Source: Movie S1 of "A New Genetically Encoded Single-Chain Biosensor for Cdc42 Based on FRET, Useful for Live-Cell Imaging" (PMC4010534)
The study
The authors build a single-chain FRET biosensor for the small GTPase Cdc42, containing full-length Cdc42 with its own membrane-targeting C-terminus, and test it in HEK293 cells, mouse embryonic fibroblasts and macrophages.

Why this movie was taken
It is part of testing the sensor in living, unstimulated fibroblasts. A mouse embryonic fibroblast (MEF/3T3 tet-OFF line stably carrying the inducible wild-type biosensor) sits on a coverslip coated with 10 µg/ml fibronectin. Left panel: ratio of FRET to mCerulean emission in pseudocolour, where a higher ratio means more active Cdc42; the colour bar runs from 1.0 (black/purple, low) to 1.24 (red, high). Right panel: the same cell in grayscale transmitted light (it looks like DIC, but the caption for this movie does not say so). Widefield, 40x, 2x2 binning, one frame every 10 s for 20 min; replay 5 frames/s. Scale bar 10 µm. No clock is printed.

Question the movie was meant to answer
How is Cdc42 activity distributed in the cell over time, and how, if at all, does it relate to movements of the cell edge?

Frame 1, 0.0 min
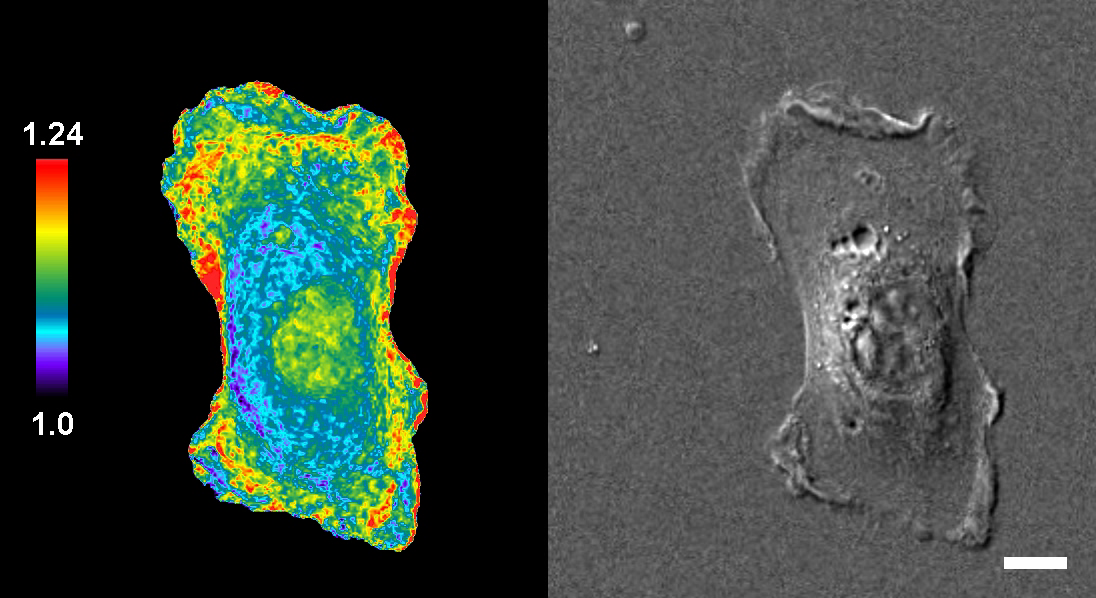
Cdc42 is a small GTPase that GEFs switch on by loading GTP, GAPs switch off through GTP hydrolysis, and RhoGDI can extract from membranes. In fibroblasts generally, its GTP-bound form recruits effectors such as N-WASP, PAKs and formins that build actin and set polarity, while integrins bound to fibronectin feed signals into its GEFs. This sensor keeps Cdc42's own lipid-modified tail, so it should follow normal membrane targeting and GDI control; the FRET/mCerulean ratio reports the local active fraction, not the amount of protein. The test is whether activity tracks edge movement in an unstimulated cell.

The fibroblast is well spread, with two broad ends joined by concave, probably tension-bearing sides. Folded ruffles at both ends, most continuous at the end farther from the nucleus, suggest active actin assembly without one clearly dominant front, though a single frame cannot show direction. Cdc42 activity is already polarised from periphery to centre: highest in patches along the margins, including the concave sides, and in a band near the main ruffle, and lowest in the cytoplasm around the nucleus. One small exception there is a moderately active spot over the largest vacuole, which could be Cdc42 on its membrane or an optical effect of the vacuole. The edge is not uniformly active. The nucleus reads intermediate, which widefield blur makes hard to interpret, and thin margins give noisier ratios.

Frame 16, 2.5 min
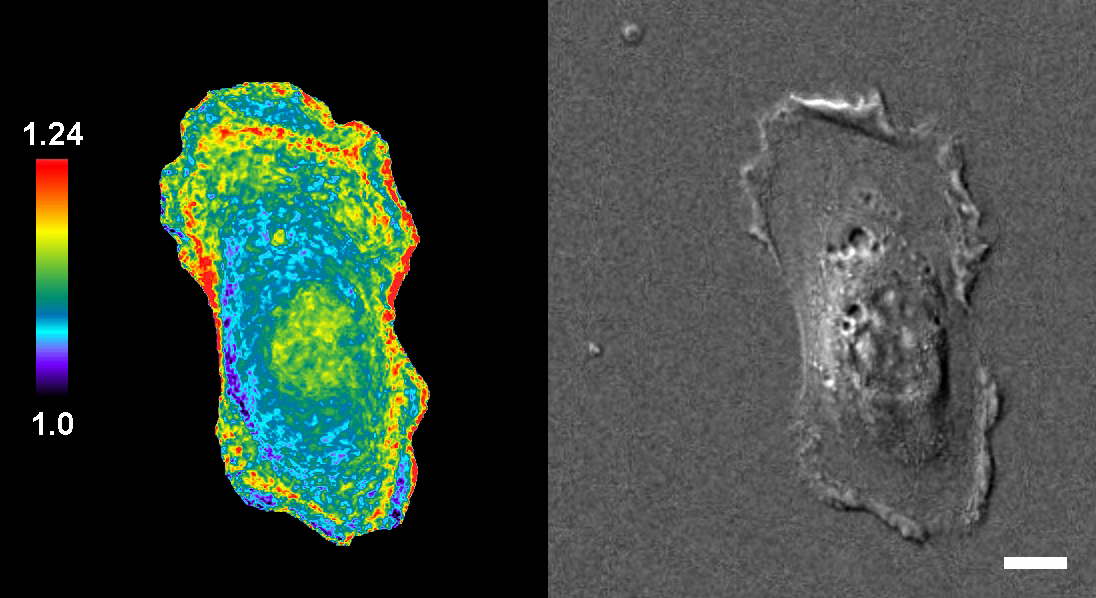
The fibroblast is pulling in the corners of its nuclear-side end while the opposite end keeps ruffling with little net advance. One rear corner withdraws steadily over the whole interval, and the pointed corner across from it shortens by about 3 µm, mostly later. Myosin contraction and adhesion release probably drive this, but neither is visible here. As these corners retract, their outermost rims read low for Cdc42 activity, a narrow active band lies just inside, and the active area behind the first corner shrinks. This fits local inactivation or loss of GEF input, though any mismatch between the two emission images at thin, moving folds could also create paired high and low strips.

At the ruffling end, one shoulder slips back about 3 µm by 1.5 min, folds fade and re-form, and the active band ends up sharper behind a less active margin. Ruffles also fold along one flank. Yet the concave sides stay highly active while barely moving, so high Cdc42 activity does not simply mark protrusion. The low perinuclear zone persists.

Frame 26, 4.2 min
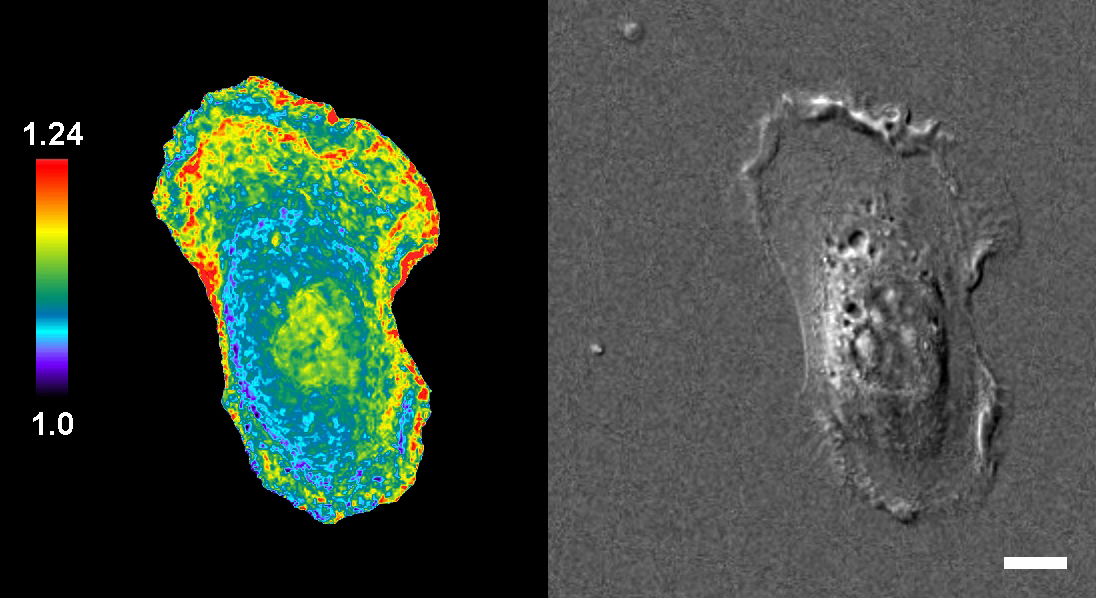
The fibroblast now pushes out a lobe from the flank of its ruffling end while its nuclear-side end keeps shrinking. From about 3 min a thin, flat sheet slides out ahead of the flank's still-upright ruffles and gains roughly 5 µm, about 4 µm of it in the last 50 s, probably by Arp2/3-driven actin assembly; those ruffles largely settle only by 4.2 min. The sheet's rim is high in active Cdc42 as it extends. That margin was already active before it moved, so Cdc42 may permit or support protrusion here, but high activity alone does not set its timing. By 4.2 min the lobe's base folds into a ruffle beside a deepened concavity.

Behind the broad front, active Cdc42 spreads into a wider zone, making the cell look more front-to-rear polarised, although the front itself advances little. At the opposite end, the low rim and inner active band break up into a patchy, mixed pattern even as the edge withdraws about 3 µm. This weakens the earlier link between retraction and a low-activity rim.

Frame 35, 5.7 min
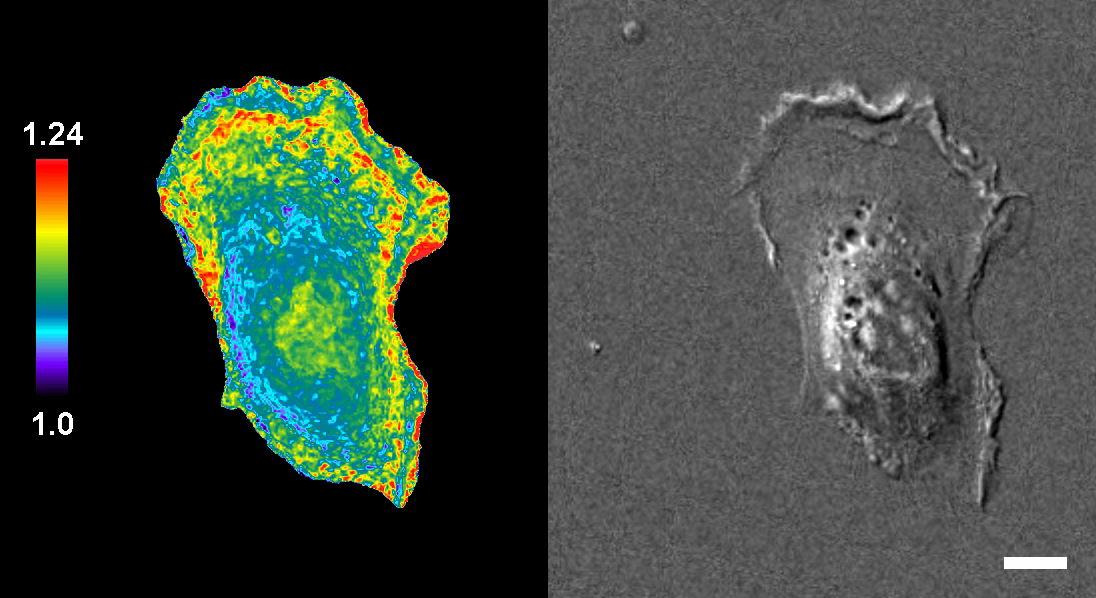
The fibroblast is clearing its nuclear-side end unevenly: the middle of that margin withdraws about 6 µm, fastest after 5.3 min, while corners on either side lag. One draws into a point, extending only slightly, and the other remains a small spur. As the rear pulls away, fine, nearly parallel retraction fibres appear behind it from about 5.3 min, showing that the membrane stays tethered to ground the cell body has left; adhesions probably hold both corners the same way. The nucleus barely moves, so this is reshaping of the rear rather than whole-body advance. Cdc42 activity along the retracting margin stays mixed, while the folded flank leading to the pointed corner has a highly active rim, so retraction has no single activity signature here.

At the opposite end, the ruffles close into ring-like folds and collapse, leaving a round vesicle just behind the front by 5.3-5.7 min. This is probably a macropinosome, which in other mouse embryonic fibroblasts forms when ruffles close (PMC4689489). It lies inside the active Cdc42 band and does not stand out clearly from it. The shoulder facing the flank lobe advances roughly 4-5 µm and a scalloped ruffle rebuilds along the front by 5.7 min. The new sheet is mostly less active than the band behind it, apart from patches at its rim. The broader active zone noted at 4.2 min has narrowed again, so it was transient rather than growing polarity.

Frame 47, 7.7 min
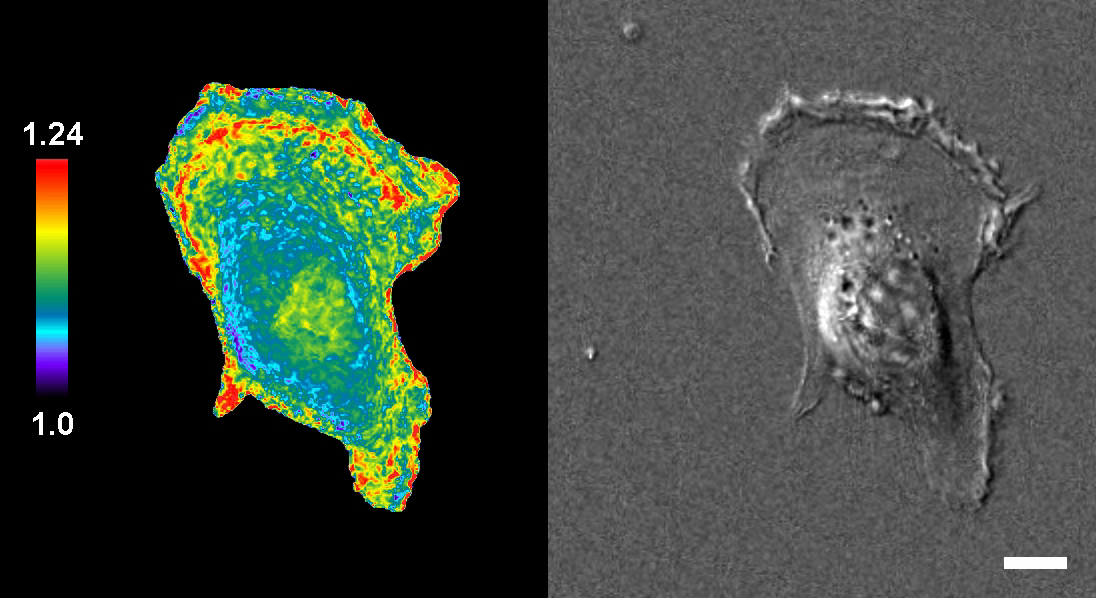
The fibroblast keeps withdrawing its rear, but two anchored corners stay behind and become highly active for Cdc42. The middle of the rear margin pulls in roughly 8 µm, mostly before 6.7 min, while the pointed corner holds its position and becomes a tail. Retraction fibres span the vacated ground, clearest at about 6 min and fading by 7.2 min, so the rear is peeling off persistent attachments, probably under actomyosin tension. The nucleus shifts forward only slightly.

The small spur switches from mixed to strongly active between about 6.3 and 7.2 min. Its tip extends about 2 µm, mainly after 6.7 min, so activation begins before most of the extension. The tail tip is also active, though patchily; between 7.3 and 7.7 min it broadens as a thin sheet. Cdc42 may therefore be promoting local actin growth in a retracting rear, although thinness could bias the ratio at the tips.

The flank lobe stays active along its rim and narrows to a point. At the front, ruffles reorganise and the middle slips back slightly. The active band behind them sharpens into an arc, again separate from a mostly less active margin. The vesicle left by the collapsed front ruffles rounds up behind the arc, supporting its reading as a macropinosome.

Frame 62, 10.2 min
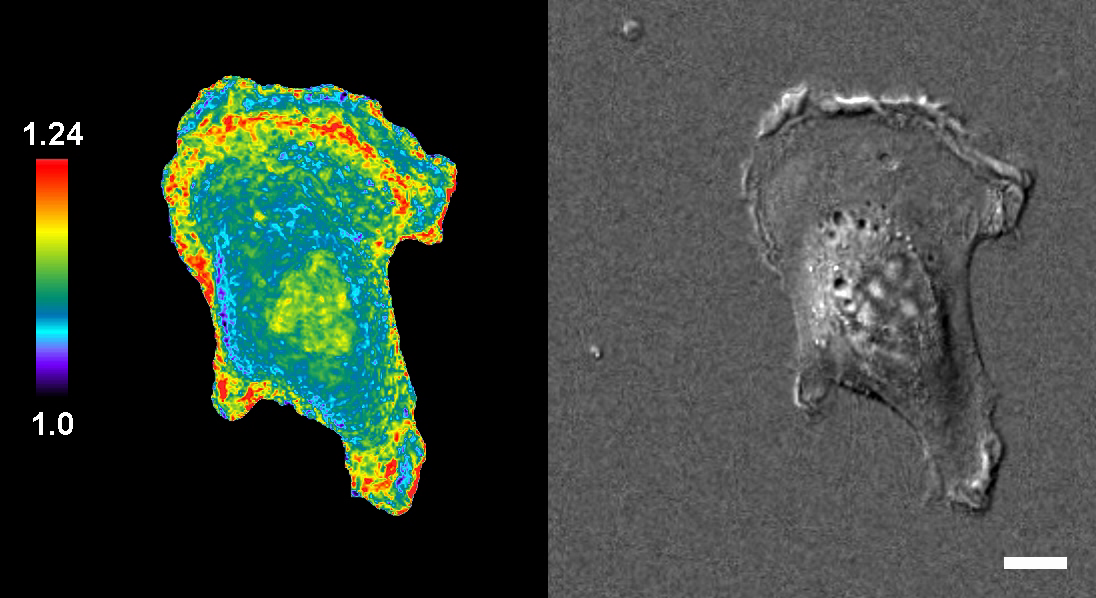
The fibroblast turns two side protrusions into broad, curled lobes while its rear retraction slows to about 1 µm. The flank lobe becomes a hook mainly because the notch beneath it cuts in by 6-7 µm; its rearward side pushes out only about 2-4 µm, between 8.5 and 9.2 min. The lobe's rim is strongly active for Cdc42 throughout this growth, then turns patchier by 10.2 min. As the lobe curls, a narrow slit appears at its base by about 9 min and persists, probably a pocket enclosed by folding membrane. The small spur spreads sideways into a rounded lobe; its activity is high across most of it until about 9.3 min, then falls and breaks into patches as the lobe rounds up. In both, high activity accompanies spreading and weakens as it ends, probably through less GEF input or more GAP activity.

The front behaves differently. Its middle makes little net progress, and the shoulder advances 2-3 µm with a mostly low-activity margin. The arc behind it thickens while the region toward the nucleus loses activity. In REF52 fibroblasts, active Cdc42 occupies a broad zone at the leading edge rather than only its rim (PMC4766498), so an inner band need not be an artefact.

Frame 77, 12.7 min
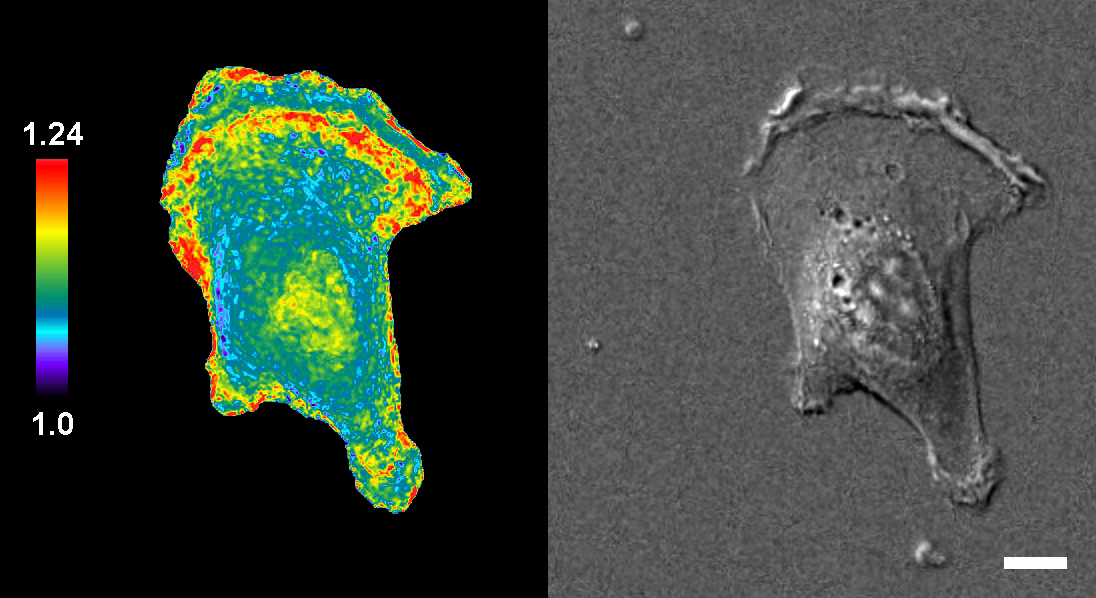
The fibroblast advances the middle of its front at last, as a short-lived burst. Between 10.2 and 11.3 min that margin moves out about 3 µm and its ruffles flatten into a thin sheet, probably through actin assembly held down on the substrate. Active Cdc42 rises in patches along the sheet's rim while the central part of the inner arc thins. Once advance stalls, ruffles rebuild by 11.8 min, the rim loses much of its activity and the arc strengthens again just behind the ruffle base, with rim patches returning by 12.7 min. Here rim activity accompanies protrusion, while the arc marks the ruffling, stalled state, though changing thickness could contribute.

The flank lobe loses its hook: its tip extends about 3 µm by 10.7 min, highly active, then holds while the rearward corner pulls in, leaving a tapered point.

At the rear, the spur's rounded lobe collapses and the tail narrows to a knob, its tip still anchored. Activity there fluctuates without a lasting rise. The concave flank opposite the lobe remains strongly active but nearly still.

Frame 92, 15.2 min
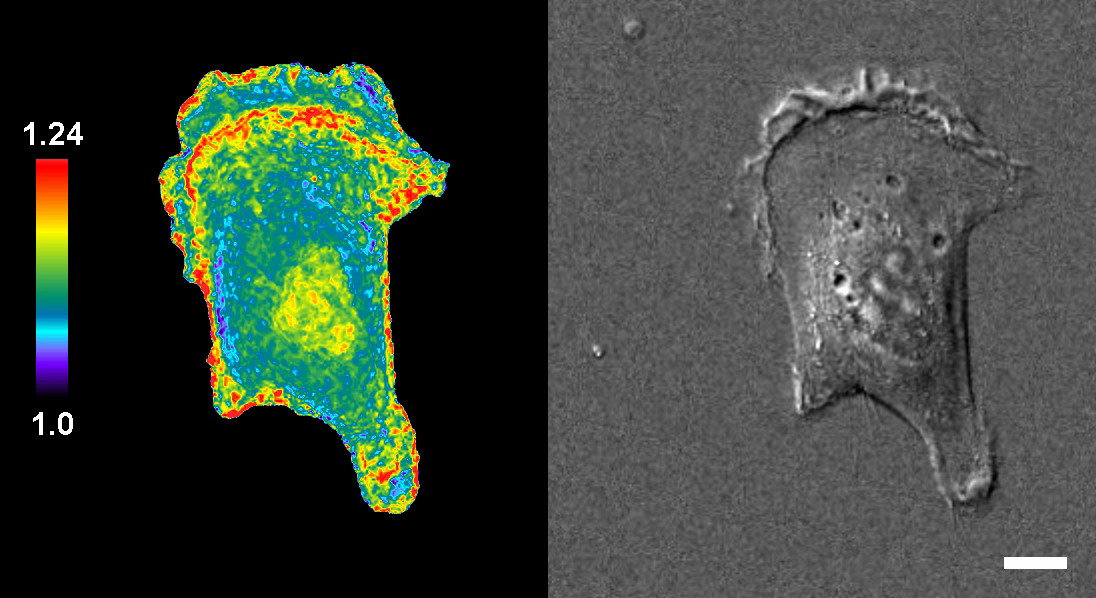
The fibroblast now mobilises the concave flank opposite the lobe, which had been highly active for Cdc42 but almost still. Its most active patch bulges out roughly 2 µm by 13.0 min, slips back, and pushes out again by 14.0 min as a squared-off flap. That flap then folds into a ruffle that joins the front's. Active Cdc42 is strong through the first bulge, then narrows to a band at the fold's inner side, continuous with the frontal arc, while the outer rim becomes patchy. This supports Cdc42 priming protrusion without setting its timing; actin and adhesion state probably decide when the edge moves.

The frontal arc barely shifts while the margin ahead of it slips back, advances 2-3 µm by 14.3 min and slips again. It follows the ruffle base, so thickness could contribute. The shoulder next to the lobe advances about 3 µm, mostly after 14 min, with a mostly low-activity margin.

The slit at the lobe's base rounds into a dark-centred vesicle by 13.5 min and sits nearer the nucleus, while the vesicle from the front also creeps inward. Macropinosomes typically move inward and contract like this (PMC4179697), so the lobe's folding has probably captured fluid. Neither vesicle carries a marked Cdc42 focus once rounded.

The lobe tip withdraws about 3-4 µm, fastest at the end, although its base stays active. The tail and rear margin hardly move.

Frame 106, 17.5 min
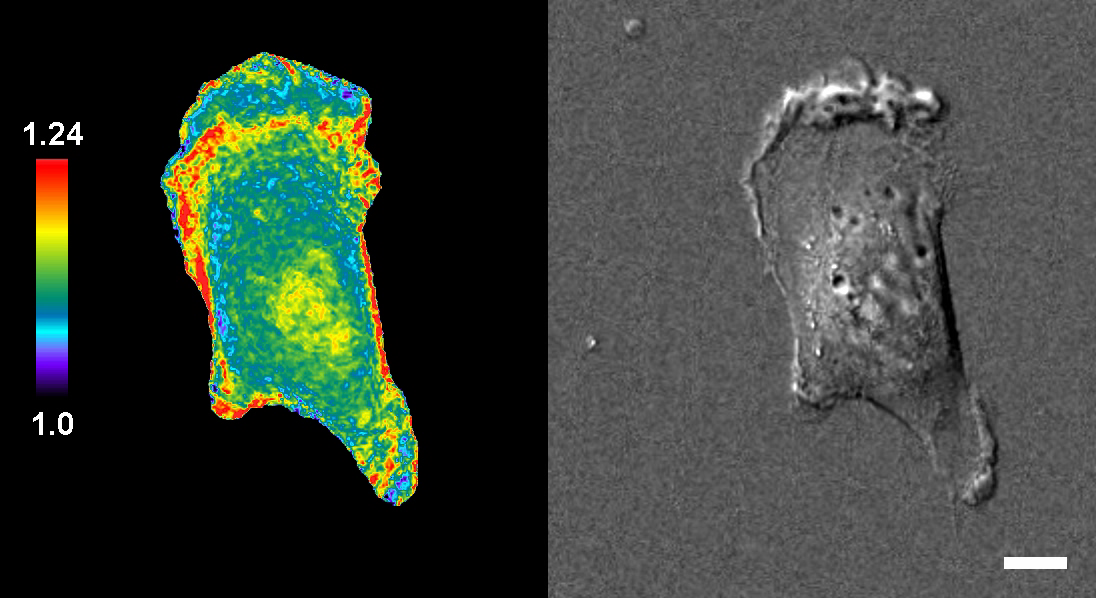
The fibroblast withdraws its flank lobe almost completely, and the shoulder in front of it pulls in 5-7 µm as well, narrowing the front. The lobe tip retreats about 11 µm at a fairly steady 4-5 µm/min, suggesting sustained actomyosin contraction and adhesion turnover rather than one abrupt detachment. Cdc42 activity turns patchier midway, but the stump and the notch above it are strongly active by 17.2 min. The link between lobe spreading and high activity at 10.2 min therefore does not reverse here: this structure shrinks while still active. In REF52 fibroblasts Cdc42 also stays active during induced retraction, where a switch to a contractile effector such as MRCK has been proposed (PMC4766498). Material folding and thickening as it gathers could contribute to the ratio.

At the front, the middle edges out about 2 µm to a blunt peak as ruffles pile into thick folds. Its rim is patchily active around 16 min, then mostly low. The arc weakens centrally while activity strengthens along the opposite flank, where the flap flattens into a smoother margin whose forward part has a low outer rim.

The rear margin and spur stay put. A ruffle develops along the tail's outer side, but the tail tip barely moves.

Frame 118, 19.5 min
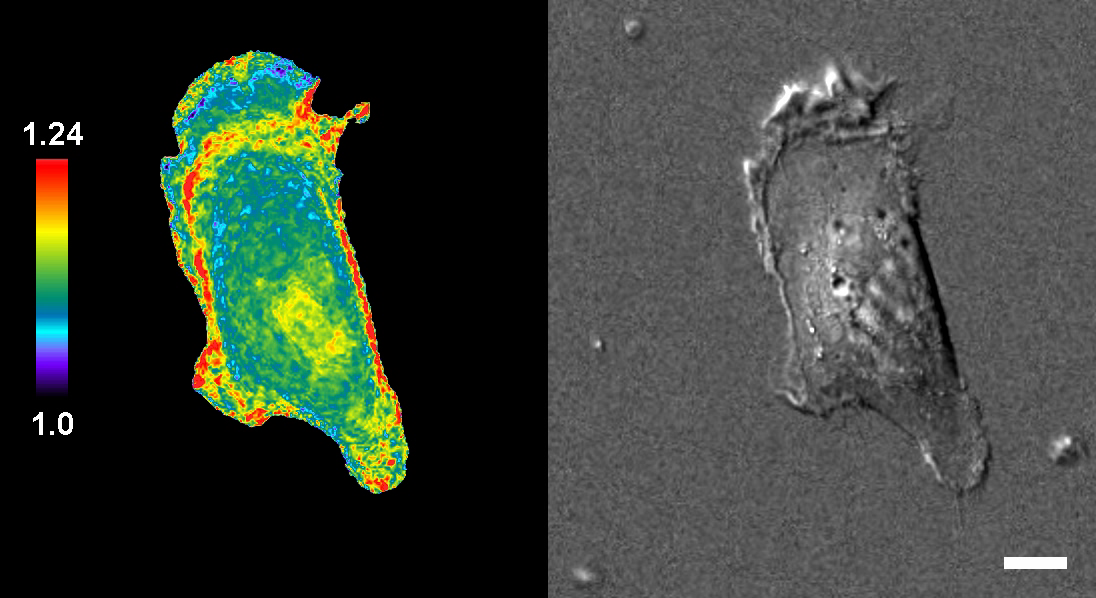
The fibroblast is dismantling the flank that carried the lobe: the front's shoulder pulls back a further 6-9 µm, mostly by 18.8 min, and the lobe stump shrinks in more gradually. The corner between them slips only slightly, so from about 18.8 min it is drawn into a thin spike. It looks like a retraction fibre held by persistent adhesion, rather than a filopodium growing outward. Active Cdc42 is strong along the withdrawing notch and into the spike, another case of retraction with high activity, though narrow structures may bias the ratio.

The rear spur does the opposite. Its outer side swells 2-3 µm, mostly after 19 min, and is highly active as it spreads, probably through local actin assembly. The tail tip, nearly fixed until now, eases in about 2 µm, still trailing a fine fibre, and becomes more active.

The front peak rounds into a dome with little net advance; its rim is mostly low, with patches late, while the arc becomes more continuous beneath the ruffles. Overall, Cdc42 activity marks dynamic margins without specifying their direction.

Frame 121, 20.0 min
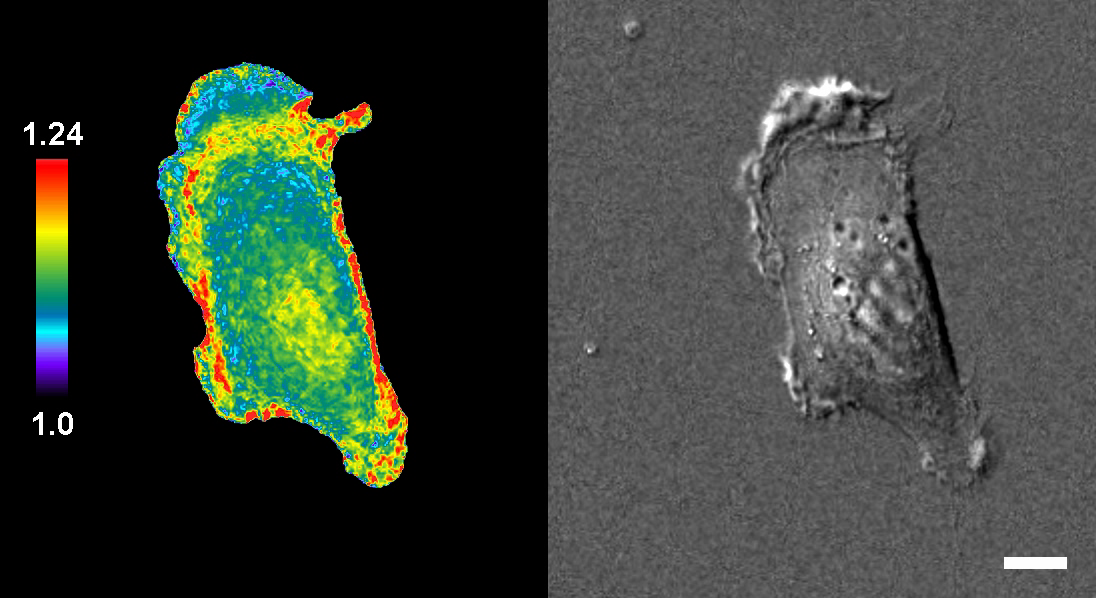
The fibroblast ends with both ends gathering inward rather than advancing. The front's dome slips back about 2 µm, and its peaked ruffles compact into a thick fold. Its rim stays patchy to low, and the active Cdc42 arc behind it becomes broader and less intense.

The rear spur's swelling proves brief: its outer side peaks at about 19.7 min, then pulls in by about 2 µm and folds upright. High activity, spread across it at 19.5 min, narrows to a band inside a patchier rim. This again links spreading with an active margin and folding with an inner band, although fold thickness could contribute. The tail eases in about 1 µm; the bright body beside it is drifting material, not a ruffle.

The flank spike thickens and reads strongly active while its tip stays put, consistent with persistent adhesion. Activity also remains high along the nearly still nuclear-side flank. Over 20 min, Cdc42 activity is peripheral and dynamic, but edge movement cannot be predicted from it alone.

